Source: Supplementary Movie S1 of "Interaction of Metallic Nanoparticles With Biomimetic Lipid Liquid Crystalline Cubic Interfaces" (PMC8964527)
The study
The authors build cell-free model membranes from synthetic lipids and study how gold and silver nanoparticles interact with cubic-phase lipid. Cubosomes are water-dispersed lipid nanoparticles with an internal cubic structure, made here of glycerol monooleate without a stabilizer.

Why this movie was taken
To follow live, by confocal microscopy, a DOPC/DOTAP lipid bilayer on a solid support when a cubosome dispersion is added. No metal nanoparticles are mentioned for this step. Three panels appear to show the same field: left, green, β-Bodipy lipid dye in the bilayer; middle, red, Cyanine 5 PE lipid dye in the cubosomes; right, merge, yellow where both dyes overlap. Scale bar 50 µm. Cubosome concentration is probably 1 mg/ml, but this is not certain. Frame interval is not stated and no clock is printed.

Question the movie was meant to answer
What happens to the green and red signals over time after cubosomes are added, and how are they distributed across the field?

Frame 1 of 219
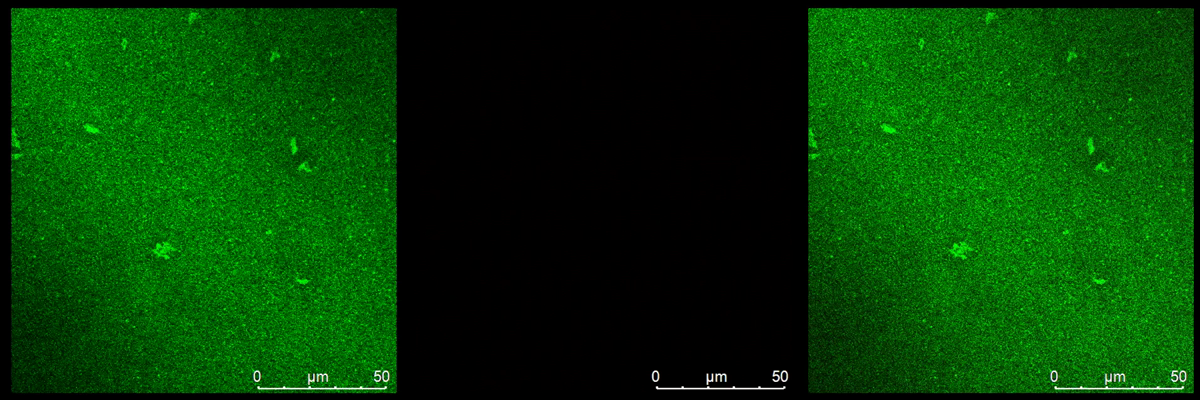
This is a cell-free membrane: a DOPC/DOTAP bilayer spread on a solid support, with β-Bodipy reporting where its lipid lies. DOPC and DOTAP carry unsaturated oleoyl chains, so such bilayers are normally fluid, with lipids diffusing within each leaflet, and DOTAP gives the surface a positive charge. The other partner is the cubosome, in which glycerol monooleate forms one continuous curved bilayer folded around two water-channel networks, tagged here with Cyanine 5 PE. Without a stabilizer coat, its lipid is more exposed to contact with a membrane. Glycerol monooleate cubosomes often carry a slight negative charge in other work, so attraction to DOTAP is plausible. The experiment asks whether cubosomes merely adsorb, exchange lipids with the bilayer, fuse with it or break it up.

At this point the bilayer appears continuous and unperturbed: β-Bodipy covers the field without obvious large gaps, and its broad brightness gradient could simply reflect uneven illumination or a tilted focal plane. A few irregular patches several micrometres across hold extra dye, probably unfused vesicles or stacked lipid left from bilayer formation. Cyanine 5 PE is essentially undetectable, even in the close-up, so no appreciable cubosome lipid has reached the membrane; this frame serves as the baseline.

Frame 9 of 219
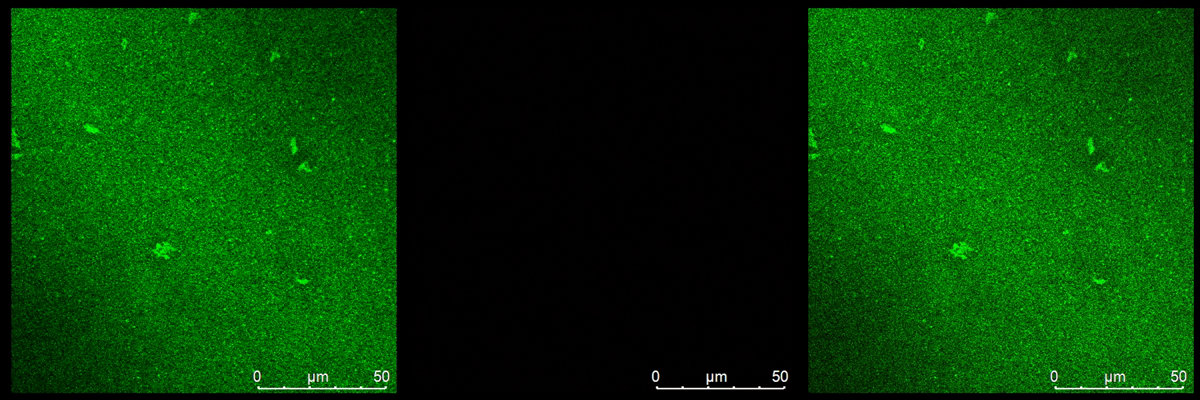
The system has effectively not been observed again since the first frame. β-Bodipy covers the field exactly as before, down to the random grain of its signal, so these frames repeat one scan rather than record a membrane holding steady. Cyanine 5 PE is at background in that scan, so no detectable cubosome lipid has docked on or mixed into the bilayer at the moment it was taken; whether the dispersion has been added is not stated.

The dye-rich patches are probably unfused vesicles or stacked lipid, but their unchanged positions cannot yet tell whether they are anchored to the bilayer or support or drifting above it. For the same reason nothing can be said about bleaching or about the fluidity of the surrounding membrane, in which individual lipids could diffuse without altering an evenly labelled layer. The frames serve as one baseline image, not as a stable stretch.

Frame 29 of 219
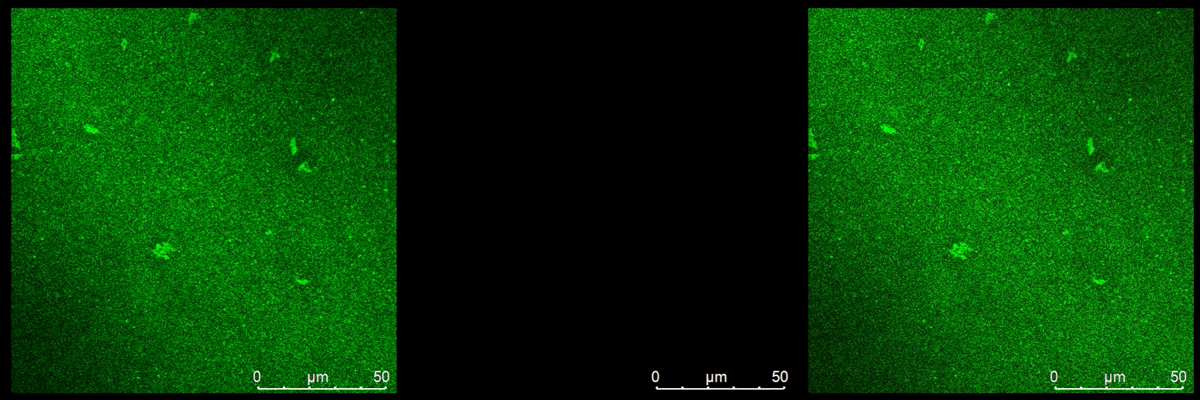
The bilayer still appears in its resting state, but this is the same view as at the start: the grain of the β-Bodipy signal repeats, so one scan is still being held. It shows continuous coverage with no gaps or spreading fronts, and Cyanine 5 PE at background, so cubosome lipid had not reached this patch of membrane in detectable amounts when that scan was made. A few sparse or weakly labelled particles could go unseen.

Many tiny dye-rich points accompany the large lipid deposits and are probably small vesicles or lipid clumps. Their fixed places here do not show that they are pinned, because no new scan has tested it. Nor does the stretch show that the bilayer holds together by itself under this illumination; that needs later scans.

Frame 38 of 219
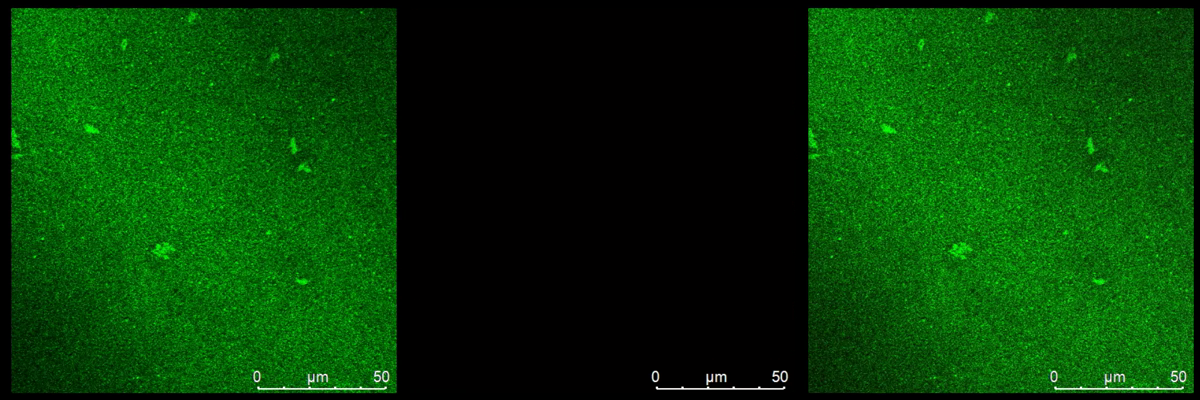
The bilayer is still intact and shows no response to cubosomes, now in a newly acquired scan: β-Bodipy remains continuous, the lipid deposits and many small bright points have kept their places and outlines, and Cyanine 5 PE stays at background. This is the first real evidence that the deposits are anchored to the membrane or support. Neither adsorption nor lipid mixing is detectable.

The membrane signal weakens toward the already dim corner beyond the paired deposits, while the opposite dim corner gains slightly and no edge, hole or front appears. Lipid removal would not brighten the far side, so a small change of focus or tilt fits better than stripping or bleaching.

The membrane just beside the paired deposits is a little dimmer than its surroundings, as it was before. This may be a small pre-existing defect where lipid stayed in the deposits instead of spreading into the bilayer, and it does not visibly grow, so the membrane around it appears stable.

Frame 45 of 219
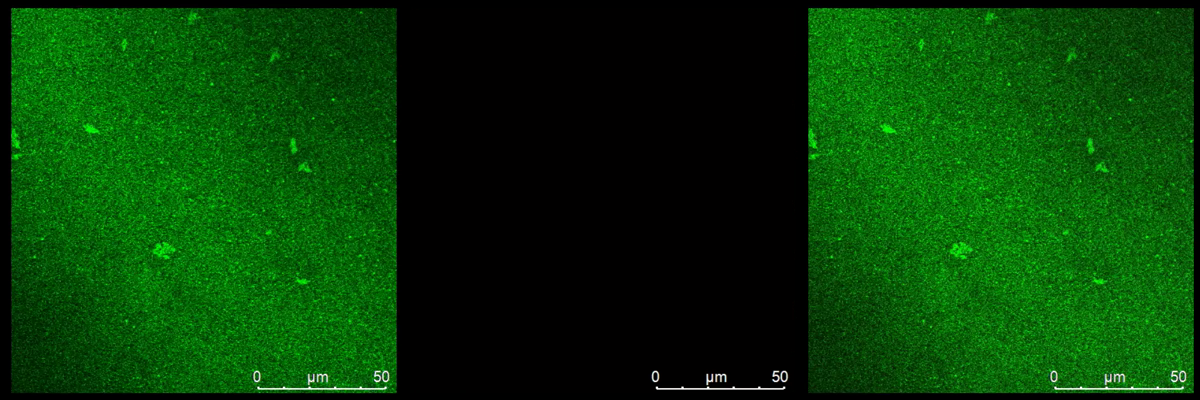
The bilayer remains at rest. β-Bodipy still forms a continuous layer with no hole, edge or front, and Cyanine 5 PE stays at background, so cubosome docking or lipid mixing is still undetectable here.

The granular lipid deposit near the middle of the membrane looks slightly more compact, its lobes less separate than before, but it stays in place and neither spreads lipid into its surroundings nor visibly depletes them. Lipid within it could be slowly rearranging, but a small focus shift or video smoothing would look the same, so I would not count this as a response. Had the deposit ruptured and fused into the bilayer, it would probably have shrunk or left a spreading halo of dye, and neither appears.

The dim corner does not visibly expand from frame to frame, which weakens any case for progressive lipid loss there.

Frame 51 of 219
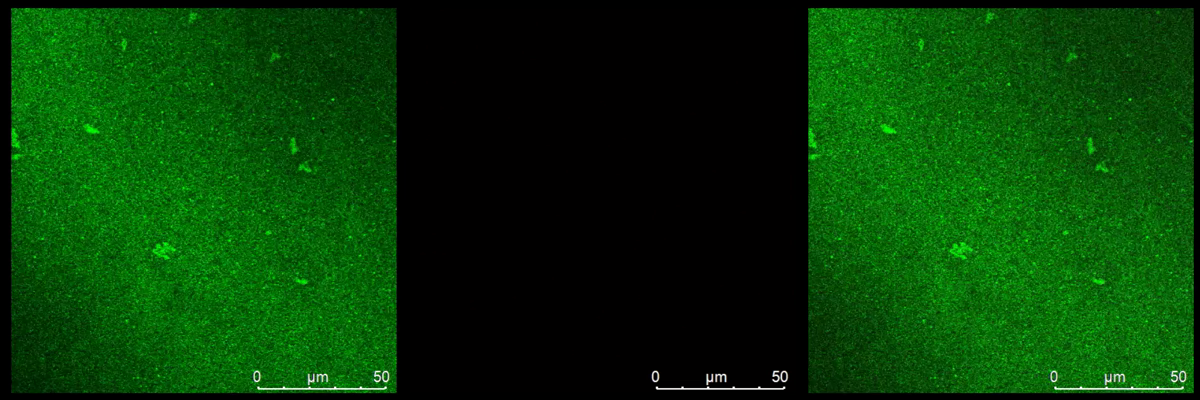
The bilayer is still continuous and shows no detectable contact with cubosomes: Cyanine 5 PE stays at background, and β-Bodipy shows no hole or moving edge. The newest scan has dimmed in the already dim corner beyond the paired deposits, where the shading reaches further inward, while the opposite dim corner has become slightly brighter than at the start. The deposits and small points within the dimmed area stay in place. Focus drifting across a tilted membrane, or a shift in illumination, would exchange brightness between opposite sides in this way; lipid being stripped away would not, and bleaching would dim both. The overall loss is only a few per cent, so bleaching is at most minor.

The granular deposit's lobes look separate again, so its earlier compact appearance was probably a focus or video fluctuation rather than lipid rearrangement. It still sheds no visible halo of dye, giving no sign that it is fusing into the surrounding bilayer.

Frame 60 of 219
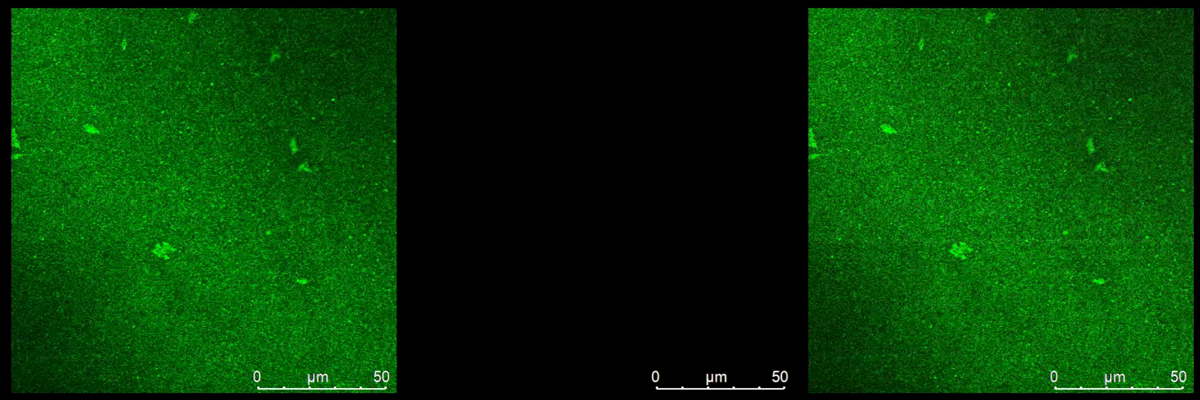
The bilayer remains continuous, and no cubosome contact is detectable: Cyanine 5 PE is still at background, and β-Bodipy shows no hole or spreading edge. The dim corner beyond the paired deposits has not kept darkening, which argues against progressive lipid loss there and favours focus or illumination drift.

In the last frame only, the membrane signal drops slightly in the opposite dim corner, from about the level of the granular deposit downward, along a faint straight boundary. Lipid removal would not be expected to follow such a line, so a small focus change or mechanical disturbance partway through the scan is likelier, though video compression could mimic it. Pipetting in the dispersion could cause such a jolt, but one frame cannot show that.

The paired deposits also look slightly broader, with a darker margin, yet they stay anchored and release no visible dye into the bilayer. I would not yet call this a membrane response.

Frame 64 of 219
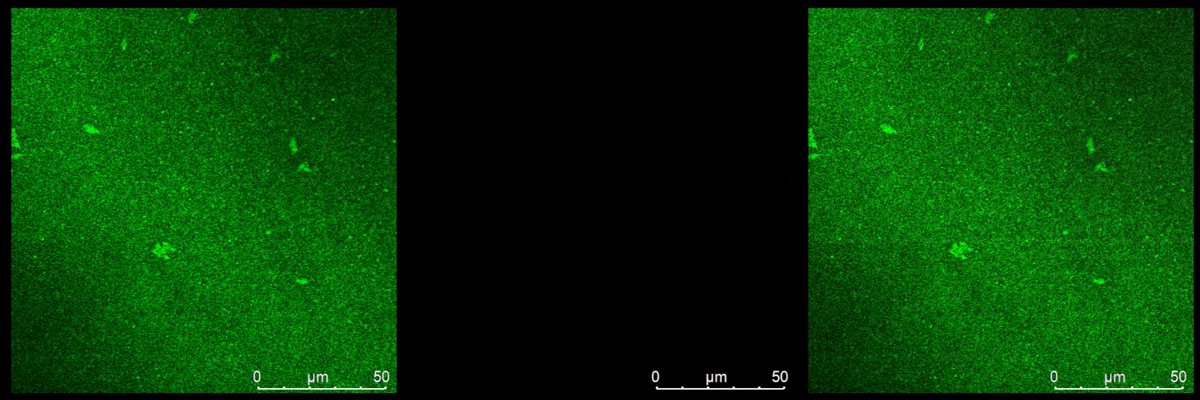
The membrane has not been imaged again since the last note: the grain of the β-Bodipy signal and the faint straight boundary below the granular deposit repeat exactly, so one scan is being held. The persistence of the boundary therefore does not count against a small focus change or jolt partway through that scan, which remains the likeliest cause. Lipid being removed from the bilayer would more likely leave irregular gaps or a moving front.

Within this scan Cyanine 5 PE is at background, so neither docking nor transfer of cubosome lipid is detectable. β-Bodipy is continuous, and the lipid deposits and small bright points are where earlier scans placed them, with no sign that stored lipid is spreading into the bilayer.

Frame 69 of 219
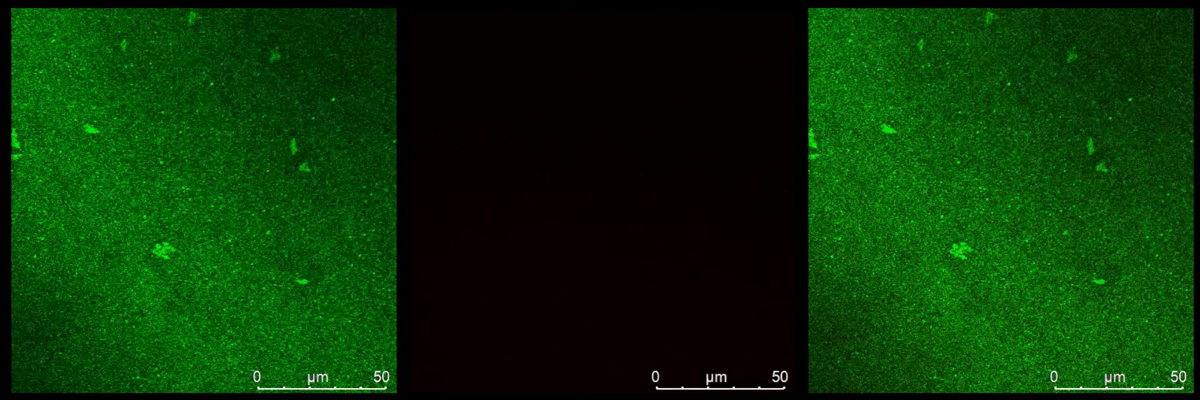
Cubosome lipid is now arriving. Cyanine 5 PE rises above background for the first time in the scan that begins just after the last note, and more than doubles in the next, as a faint haze without distinct points or edge. Within each scan the haze is weaker at the top and stronger at the bottom, and the top of the second scan takes up nearly where the bottom of the first left off. The signal was therefore probably climbing steadily while each image was swept, so the lower half looks ahead without delivery having to come from that side. The haze may be unresolved particles in the liquid just above the membrane or dye already entering the bilayer.

The first of these scans also carries a band of alternating bright and dark lines in β-Bodipy, gone in the next while the deposits stay in place. A brief vibration fits, perhaps from adding the dispersion. The bilayer remains continuous but dims noticeably in the latest scan, without holes.

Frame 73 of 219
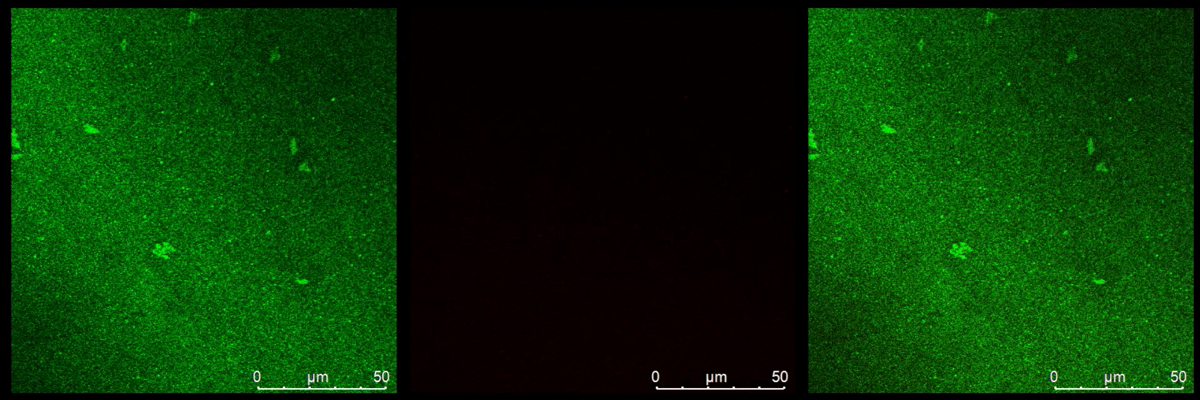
Nothing new has happened to the bilayer in these frames, because they repeat the scan of the last note; the Cyanine 5 PE haze only gains fine detail as the video refines the held image. Its failure to brighten or gather into points therefore says nothing about whether cubosomes are binding.

The held scan does hold a clue to where the cubosome lipid is. Apart from the top-to-bottom rise, the haze is somewhat weaker where the membrane signal itself is weak, toward the dim corner beyond the paired deposits. Dye in the plane of a tilted bilayer would follow the membrane's brightness like this, whereas particles spread through the liquid above would follow it only if illumination is uneven. Cyanine 5 PE mixing into the bilayer is thus possible already, but not yet separable from unresolved particles near the surface.

β-Bodipy shows no hole, front or halo, and the lipid deposits keep their outlines.

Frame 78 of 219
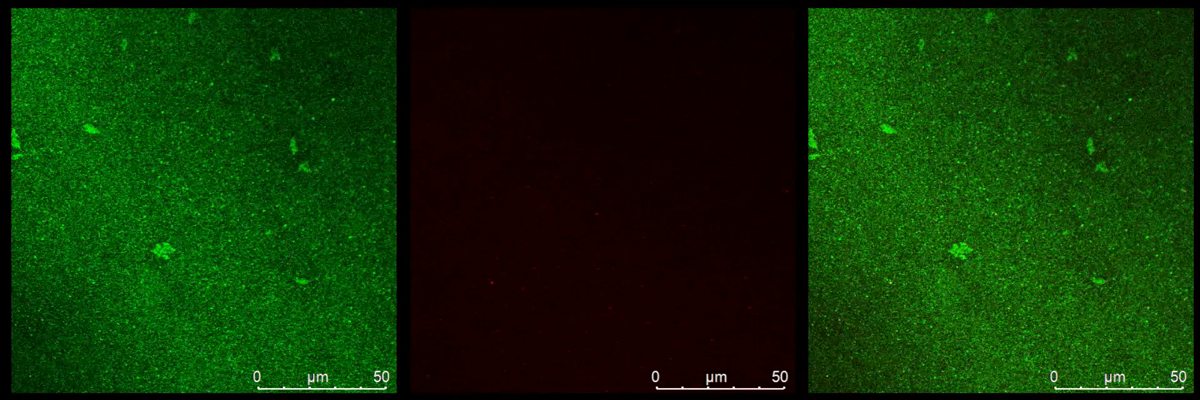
Cubosomes have now reached the membrane, and the first are probably docking while their lipid also spreads within the bilayer. Cyanine 5 PE gathers into a few discrete points in one scan and more in the next. The first points persist into the new scan, so they are probably bound: a free particle a few hundred nanometres across would normally diffuse away. Most of them carry β-Bodipy as well, which rises at these spots in the same scan as Cyanine 5 PE. Bilayer lipid therefore probably joins docked cubosomes almost at once, although a few points formed where β-Bodipy was already slightly raised.

The haze roughly doubles or more from scan to scan and now closely follows the bilayer's own brightness pattern, fading toward the same corners. That favours Cyanine 5 PE mixed into the membrane over particles in the liquid, though shared uneven illumination could contribute. In other work glycerol monooleate cubosomes fuse with DOPC bilayers and release dye that spreads outward (PMC6776645). β-Bodipy keeps dimming across the field without holes.

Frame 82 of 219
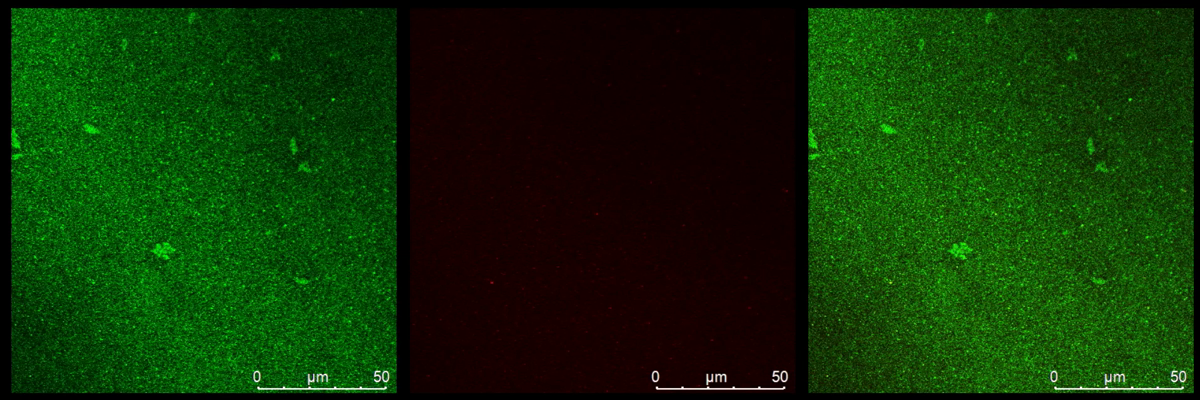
The membrane has not been scanned again since the last note, so no new docking is recorded. More faint Cyanine 5 PE points seem to appear step by step, but the overall Cyanine 5 PE level and the grain of the β-Bodipy signal stay the same; the video is only sharpening a held scan. Cubosomes landing one at a time cannot be read from it, nor can release, a binding rate, or the absence of spreading dye.

What the sharpened scan does show is a few dozen points, most numerous in the lower part of the field, about 85 per cent of them coinciding with a local β-Bodipy peak. Chance overlap would be only about a fifth. Cubosomes at these spots therefore already hold bilayer lipid, or have drawn it beneath themselves. The Cyanine 5 PE haze between them still follows the bilayer's brightness, consistent with cubosome lipid dissolved in the membrane. β-Bodipy stays continuous, without holes around the points.

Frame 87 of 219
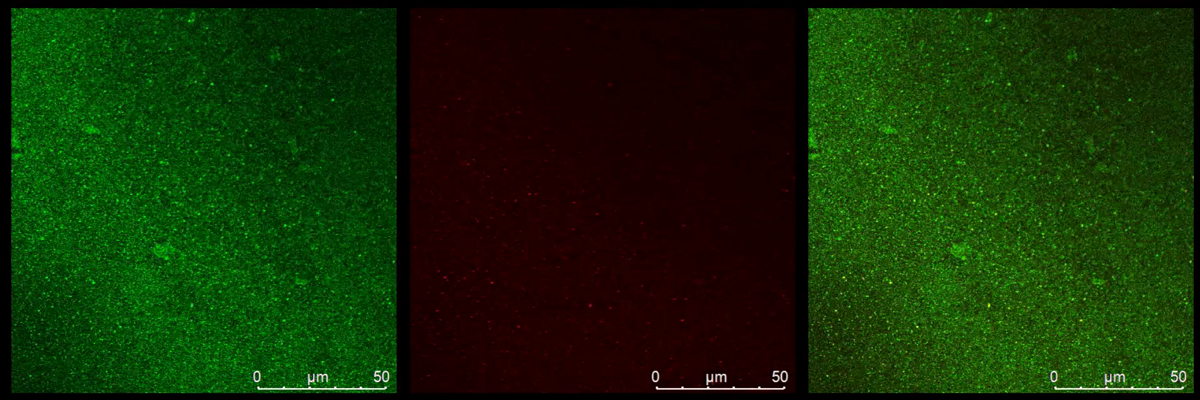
Cubosomes keep docking and cubosome lipid keeps entering the membrane. Cyanine 5 PE rises in two steps, each a new scan, and the points now number more than a hundred; most earlier ones stay in place through both, which supports firm attachment. They are scattered about as chance would place them, as expected for particles landing independently. About nine in ten coincide with a β-Bodipy peak, so bilayer lipid gathers at docked cubosomes.

The Cyanine 5 PE haze follows the bilayer's brightness still more closely, which points to cubosome lipid dissolving in the membrane itself. β-Bodipy meanwhile keeps weakening everywhere, by a few per cent per scan, as dilution by incoming lipid or loss to docked particles would produce.

The large lipid deposits begin to fade and lose detail, and a trace of Cyanine 5 PE appears in them. Exchange of their lipid with the changing bilayer is likely, although a focus shift could contribute to the fading. No holes open.

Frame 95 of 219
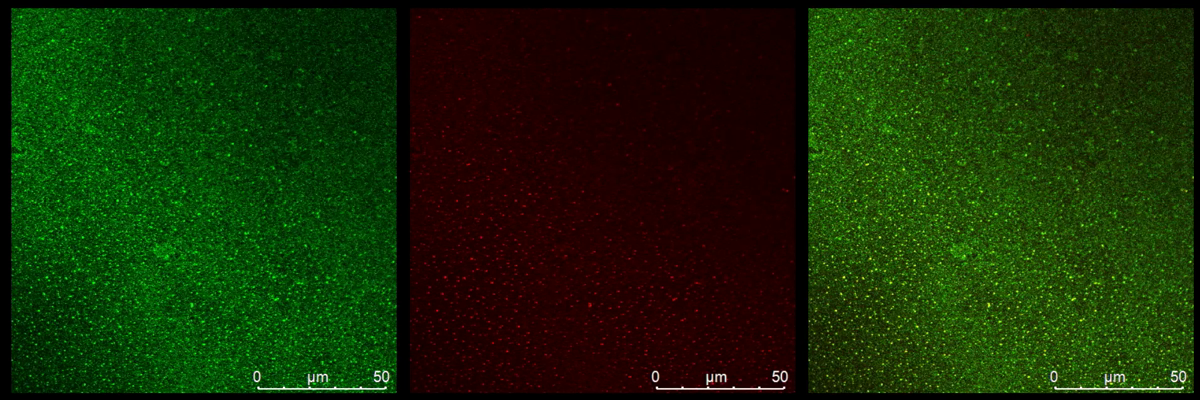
The membrane now begins to break up into many mixed-lipid sites. Cyanine 5 PE points more than double in one new scan, to several hundred, and over nine in ten carry a β-Bodipy peak, against under one in five by chance. Earlier points mostly stay put, so attachment still looks firm. The new sites are dense in the lower half and sparse above; if their number climbs while the image is swept from top to bottom, part of that lead is scan timing, though the dim corner beyond the paired deposits also lags for delivery or focus.

The deposits no longer stand apart: their β-Bodipy excess has dropped by more than half in two scans, while weak Cyanine 5 PE builds up in them. Stored lipid and cubosome lipid are therefore probably exchanging; focus alone would not add the second dye.

The haze still mirrors the bilayer. In other work, once a bilayer is saturated with glycerol monooleate, cubosomes last longer on it and gather its dye (PMC6776645); something similar may be starting here. β-Bodipy persists between sites, without clear holes.

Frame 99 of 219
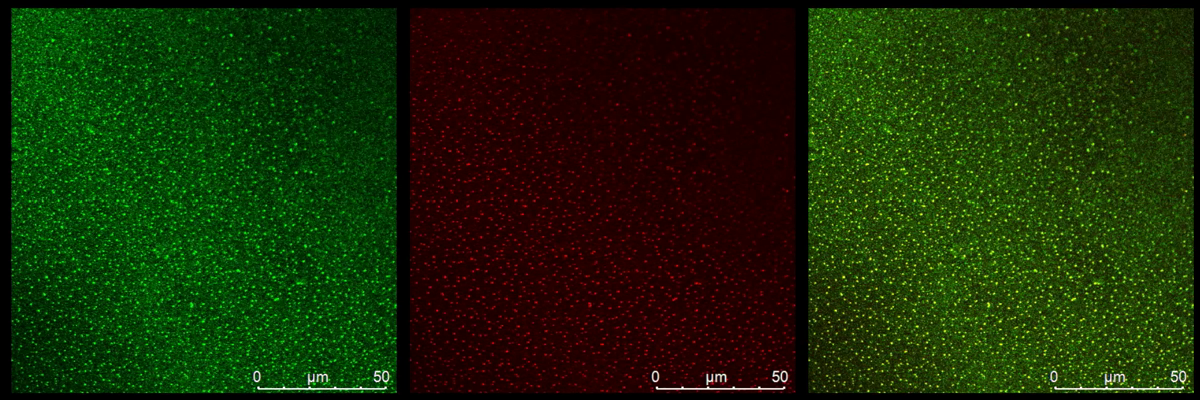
Mixed sites of cubosome and bilayer lipid now dot nearly the whole membrane. In one new scan their number almost doubles and extends from the lower half through the upper field, thinning only toward the dim corner beyond the paired deposits; the following frames merely repeat and sharpen that scan. β-Bodipy peaks at nearly every Cyanine 5 PE point, so both lipids join each visible site from its first appearance. Most earlier points, including the brightest, keep their places.

So many sites appearing in one scan, each with bilayer lipid from the start, looks less like particles landing and then slowly mixing than like a membrane already loaded with cubosome lipid separating into droplets or buds. In support, the Cyanine 5 PE haze between sites has almost stopped rising while the sites brighten. That mechanism is a guess.

β-Bodipy weakens between points, and the deposits keep only part of their former contrast, now with clear Cyanine 5 PE. A focal plane risen to the sites' level could contribute. No sharp-edged hole opens.

